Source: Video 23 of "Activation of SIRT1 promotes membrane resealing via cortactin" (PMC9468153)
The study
The authors injure the plasma membrane of cultured cells and isolated mouse muscle fibres with a laser, and test whether the deacetylase SIRT1 and the actin-binding protein cortactin have a role in resealing.

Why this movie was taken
It is one of a set of three conditions in COS7 cells expressing cortactin-mCherry (red) together with GFP alone, SIRT1-GFP, or a deacetylase-defective SIRT1 mutant (H355Y-GFP). By its number, this is the SIRT1-GFP condition (green); no label in the frames confirms this. Red and green are overlaid in a single panel. A 1 × 1 µm spot at the cell edge was irradiated with a 405 nm laser, 15 times over about 20 s, on a confocal microscope with a 100× objective. The protocol states images every 5 s for 20 s before injury, images during or just after irradiation, then every 5 s for 4 min. The injury site is not marked, and no clock or scale bar is visible in the frames supplied.

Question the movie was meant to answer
How is cortactin-mCherry distributed at the injury site over time when SIRT1-GFP is co-expressed?

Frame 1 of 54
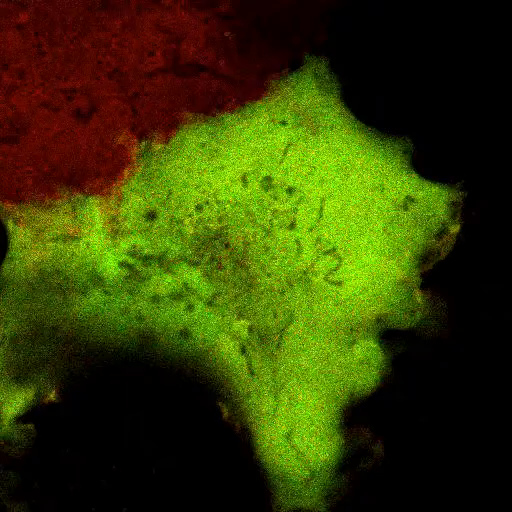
Two neighbouring COS7 cells are at rest, apparently before injury. One carries both cortactin-mCherry and the GFP-tagged protein, presumably SIRT1-GFP; its neighbour shows cortactin-mCherry with little or no GFP. Cortactin binds actin filaments and, with Arp2/3, promotes and stabilises branched networks beneath the plasma membrane. In other work, acetylation of its repeat region weakens actin binding, and SIRT1 can reverse this.

When a laser opens the membrane, calcium is expected to rush in, driving vesicle fusion and remodelling of cortical actin until the hole reseals. The experiment asks whether cortactin gathers at such a wound while extra SIRT1 is present.

For now, the double-expressing cell holds the GFP protein throughout its cytoplasm, with small round and worm-like gaps where organelles, probably vesicles and mitochondria, exclude it. SIRT1 is often nuclear, but no bright nucleus stands out here, and diffuse GFP alone could look similar. Cortactin is mostly spread through the cytoplasm too, with relatively more along parts of the periphery and the border with the neighbour, consistent with actin-rich ruffles or cell contacts. The cell's concave edges between pointed corners suggest a cortex under tension between adhesions. No edge shows a focal cortactin cluster that would mark a wound response, so this frame serves as the baseline.

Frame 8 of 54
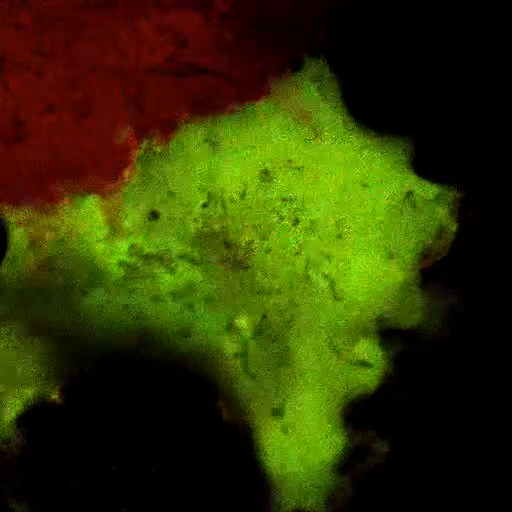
The double-expressing cell probably receives its wound in this interval: between frames 5 and 6 a short stretch of the free edge below the upper corner dips slightly inward, and its thin rim loses more than half its cortactin and about half its GFP while the adjoining edge holds. The whole scene also shifts more between these two frames than between any earlier pair, as a pause for irradiation would produce. The dip is small and unmarked, and other thin margins flicker too, so the site remains a guess. Most corners and the neighbour border hold their positions, so overall adhesion and tension survive.

Both proteins then dim by about a tenth across the cell, in step, while cortactin in the neighbour stays level. The loss is uneven, strongest beside the large concave edge and absent from the long arm, so a change in focus or cell height is likelier than cytosol leaking from the wound, though a small leak cannot be excluded. Cortactin does not gather at the dip; it stays relatively enriched at the neighbour border, and a faint streak behind the upper corner becomes somewhat clearer, perhaps a fold.

Inside, the curled, worm-like organelle loses its S shape and another becomes visible in a rounded lobe of the free edge, probably mitochondria moving or shifting through the focal plane.

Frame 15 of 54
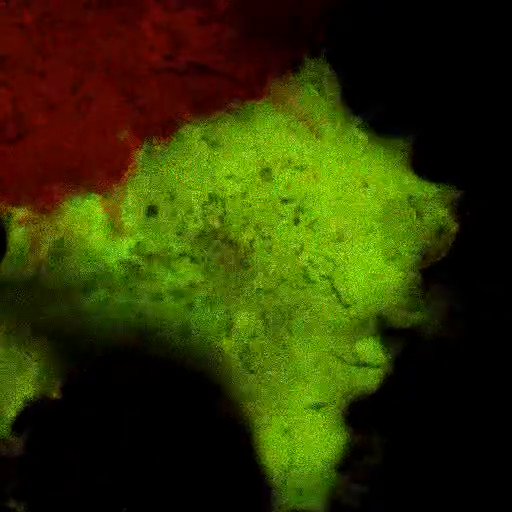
The double-expressing cell starts to refill the dip in its free edge and then pushes past the old outline: by about frames 11 to 12 the lost rim has returned, and by frame 15 a small, faint projection stands there with a fine wisp beyond it. On the stated schedule this is roughly 25 to 45 s after irradiation, when other cells are resealing and rebuilding cortex. A bleb, a ruffle or a plug of cytoplasm could all begin this way. Cortactin-mCherry rises in the projection together with the GFP protein, at the same ratio as in the cytoplasm behind it, so cytoplasm moving in explains it without selective recruitment.

Elsewhere cortactin stays enriched along the neighbour border and in the streak behind the upper corner. The GFP-excluding threads near the free edge lengthen over several frames, both in the rounded lobe and in the cytoplasm above it, probably mitochondria extending along microtubules or tilting into focus. The bright patch by the large concave edge fades late, perhaps a thick fold flattening. Away from that edge the dimming has largely levelled off, so a large, continuing leak is unlikely.

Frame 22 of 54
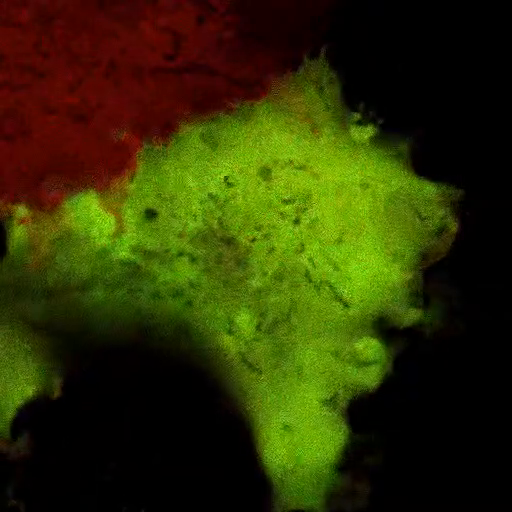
The double-expressing cell builds a local protrusion on its free edge below the upper corner, exactly where the edge had dipped, which makes this the strongest candidate for a wound response. The faint projection grows over successive frames into a GFP-filled knob with fine spikes or fragments beyond it. Cytoplasm entering a bleb where the cortex has weakened could produce this, as could an actin-driven ruffle; the small outlying pieces might be shed membrane, since laser-injured cells can excise damaged membrane with ESCRT-III (PMC6491720). The site is unmarked, so the link to injury remains a guess, now a better supported one.

Cortactin-mCherry does build up in the knob, by roughly two fifths, but the GFP protein rises by about a third at the same time. The ratio hardly moves, and it moves equally in the lamella beside the knob, so the extra cortactin is best read as extra cytoplasm rather than selective recruitment. The nearby streak shrinks to a small remnant, and the small cortactin-rich spot already present at the far end of the neighbour border persists, slightly clearer. The cytoplasm retains its GFP, arguing against a large, lasting leak. Organelle threads near the free edge straighten or disappear, consistent with continuing transport or focal shifts.

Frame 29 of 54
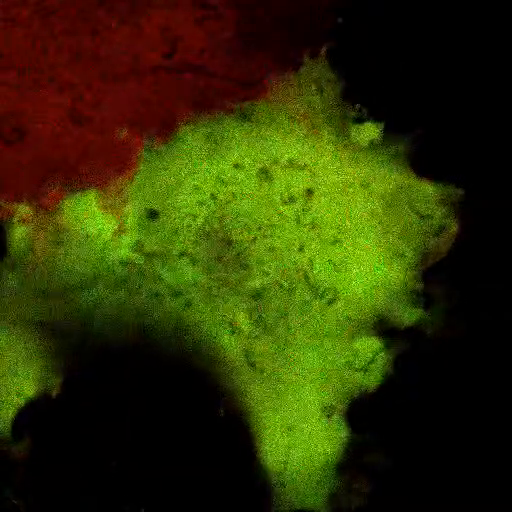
The double-expressing cell keeps its new free-edge protrusion and fills it out: the knob below the upper corner broadens outward and stays packed with GFP protein, while most of the fine spikes beyond it fade. A bleb would often be pulled back within a minute or two as actin and myosin reassemble beneath it, so its persistence suggests either slow retraction or a ruffle still being pushed out. Cortactin-mCherry rises a little further in the knob together with the GFP protein, but forms no distinct rim around it, although the strong overlay could mask a thin layer. The lamella just behind dims in both signals, so the knob now stands out partly because its surroundings fade. The fading spikes may be filopodia retracting or fragments drifting away, so membrane shedding remains unproven.

Inside, the long GFP-excluding thread stays straight at first, then bends quickly into a hook and becomes less distinct. This is probably a mitochondrion losing tension along its microtubule track or tilting out of focus. Calcium overload can curl or fragment mitochondria, but no cell-wide rounding appears. Retained cytoplasmic GFP again argues against a large leak, without showing when or where resealing occurred.

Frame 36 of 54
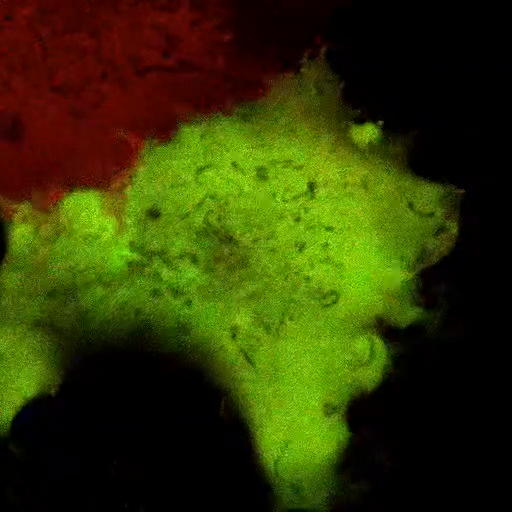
The double-expressing cell holds the knob below its upper corner at nearly constant size while its outline becomes rounder, and both cortactin-mCherry and the GFP protein brighten slightly inside it. A rounded body that neither retracts nor spreads fits a bleb, perhaps pinching in at its base, better than an advancing ruffle. Part of the rounder outline comes from a sharper image at frame 31, so shrinkage is not established. Cortactin is no richer at the knob's rim than in its core, which argues against a thick actin shell, although the GFP overlay could hide a thin one. The lower lobe on this edge smooths into a dome around a curved organelle.

The lamella behind the knob keeps dimming in both signals while cytoplasm near the large concave edge regains brightness. That opposite change suggests that the optical plane is already rising, or the cell tilting, rather than cytosol escaping.

Near the neighbour border, a GFP-rich tuft with short streaks brightens and persists at the inner end of the cortactin-lined cleft, probably a membrane fold or locally thicker cytoplasm; cortactin does not clearly rise with it. Organelle threads become longer and more distinct across the cell, probably mitochondria straightening or entering focus, which argues against widespread fragmentation. GFP retention remains compatible with a sealed membrane, but the wound site is still unconfirmed.

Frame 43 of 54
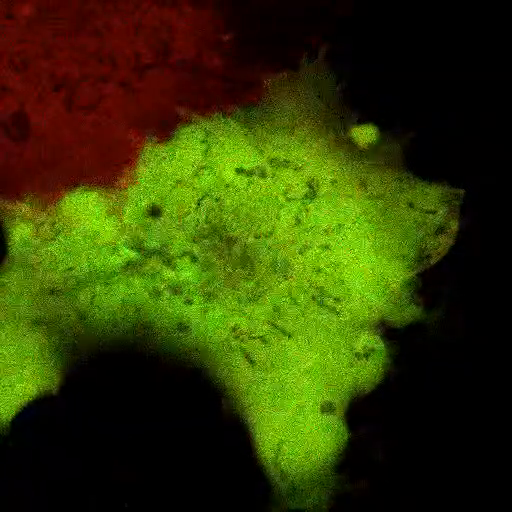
The double-expressing cell keeps its knob as a compact ball, still filled with GFP protein and without a distinct cortactin rim. The small satellite beyond it is lost while the corner beside it dims, leaving the ball more sharply set off. A bleb joined by a narrow neck fits, but so does a detached vesicle, so neither resealing nor shedding is established.

At the neighbour border, GFP-rich cytoplasm partly fills the cleft between the lobes and the cortactin-lined seam shrinks. Cytoplasm near the large concave edge also brightens. The cell may be spreading or thickening here, but these changes appear fairly abruptly while the upper corner dims, so a focal shift or tilt could explain them without cortactin leaving the contact.

In the rounded free-edge lobe, the curved organelle breaks into short dark pieces, probably a mitochondrion fragmenting or partly leaving focus. Rods elsewhere persist, so widespread fragmentation remains unlikely. The cell still retains its GFP and shows no new cortactin focus.

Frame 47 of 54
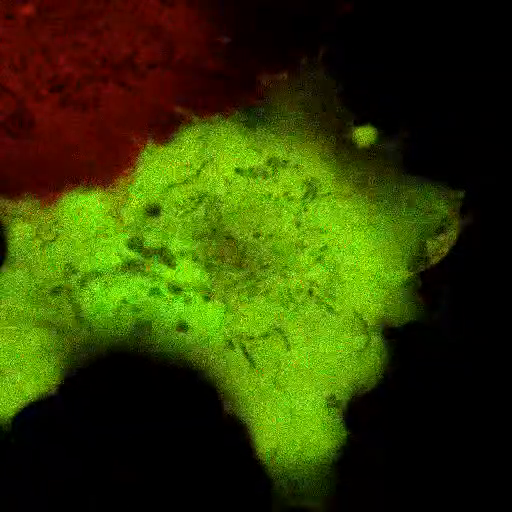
The double-expressing cell loses both cortactin and GFP signal from its thin margins while the cytoplasm beside the large concave edge brightens, most clearly in the last two frames. The upper corner and the lamella of the free edge dim, and round vesicles and dark organelle clusters sharpen inside the brighter band. The neighbour's thin margin dims at the same time. Because two cells change together and the outline barely moves, the optical plane has probably risen out of the thin lamella into thicker cytoplasm; local thickening remains possible. Loss confined to thin regions is not the pattern expected of a cell-wide leak.

The knob stays bright and becomes rounder as the corner beneath it fades, so it probably stands above the lamella, as a bleb or detached vesicle would. Cortactin-mCherry forms no clear rim around it. The outer flap also stands out as the lamella behind it fades, probably because it curls upward like a ruffle. It carries both proteins, and its cortactin does not rise relative to GFP, so this is not convincing recruitment.

In the rounded lobe, a curved thread replaces the short pieces, making my earlier suggestion of mitochondrial fragmentation less likely than a change of focus.

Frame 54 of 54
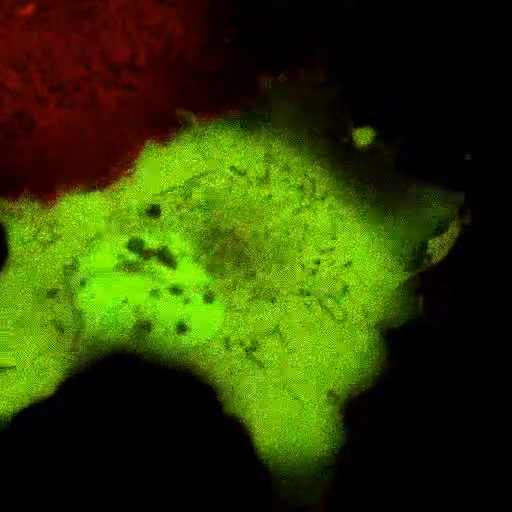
The double-expressing cell now reveals what is probably its nucleus: the GFP-rich area beside the large concave edge sharpens into a smooth-bordered oval with dark inclusions that hold their places. These look like nucleoli, which would exclude the GFP protein, although vesicles are possible. My earlier reading of this area as thickened cytoplasm with vesicles and organelle clusters should be revised. Nuclear enrichment fits SIRT1-GFP but does not prove its identity, since free GFP also enters nuclei.

The lamella fades further while the outline holds, so the focal plane probably continues to rise, bringing the nucleus into view rather than SIRT1 moving into it. The dimmer zone beside the oval may be Golgi-rich cytoplasm that partly excludes GFP.

The knob persists as a ball of nearly unchanged width, still carrying cortactin and GFP protein together, though both fade by about a fifth, probably as it too begins to leave focus. No distinct cortactin rim forms. The movie ends with cortactin at the candidate site but without evidence that it was recruited there selectively; the unmarked injury, GFP overlay and loss of thin margins from focus prevent any conclusion about what SIRT1 does.

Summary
Cortical actin supports the plasma membrane. In other work, calcium entering a wound drives vesicle fusion and actin remodelling, and SIRT1 can deacetylate cortactin (PMC13278358), a change expected to strengthen actin binding. The frames fit five images before injury, a pause between frames 5 and 6, and then 4 min at 5 s steps; times below count from frame 6 and assume that schedule.

The double-expressing cell begins with cortactin-mCherry diffuse in its cytoplasm and relatively enriched at the neighbour border and outer flap. Between frames 5 and 6 its free edge dips inward below the upper corner, the probable wound. The edge refills by about frames 11–12 (25–30 s) and grows into a knob filled with both proteins (frames 15–30, about 45–120 s), which rounds up and persists to the end (240 s). This is probably a bleb, possibly detached. Both signals dim by about an eighth after frame 5, in step, and GFP later returns almost to its starting level, arguing against a large, lasting leak. From about frame 29 the thin lamella fades while thicker regions brighten, most strongly after frame 45, when a GFP-rich nucleus appears; focus probably rose.

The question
This movie answers only partly. At the candidate site, cortactin-mCherry first falls with the edge dip, then returns and builds up in the knob from about frame 12 to frame 32, reaching roughly the brightness of the deep cytoplasm and remaining there to about frame 45. GFP protein rises almost equally. The cortactin-to-GFP ratio in the knob becomes slightly higher than in deep cytoplasm but no higher than in the lamella beside it, and rim and core differ little, so the movie shows cortactin at the site without showing selective recruitment. Elsewhere cortactin keeps the border and flap enrichment present in frame 1; the flap's late prominence is not a relative rise in cortactin. In Supplementary Video 22, from the same series, the same frame gap brings a larger local notch at a concave edge, which supports the timing; no clear cortactin rise over GFP follows along that rim. Single cells, the unmarked injury and the unlabelled conditions allow no conclusion about SIRT1.

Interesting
1. The knob grows from the dipped stretch of edge and persists as a ball while the lamella behind it fades. It could be a bleb that failed to retract or a vesicle being shed with damaged membrane, as ESCRT-III does in laser-injured cells (PMC6491720). Confidence is moderate for a bleb-like structure and low to moderate for the injury link. Test with a membrane dye, z-stacks, a marked injury site and photobleaching to check continuity with the cell.

2. Both proteins dim together just after the presumed injury, unevenly, and GFP later recovers, while the neighbour's cortactin barely changes at first. A height or focus change is likelier than leakage; a brief flattening of the wounded cell is possible. Confidence is moderate. Test with z-stacks, autofocus, an entry dye and uninjured controls.

3. The GFP protein is abundant in cytoplasm and enriched in the probable nucleus, whose dark inclusions may be nucleoli. If it is SIRT1-GFP, a large cytoplasmic pool could act on cortactin near the membrane. Confidence is moderate for the nucleus, low for function. Test with a DNA stain, nucleolar marker, endogenous SIRT1 staining and forced nuclear or cytoplasmic SIRT1.

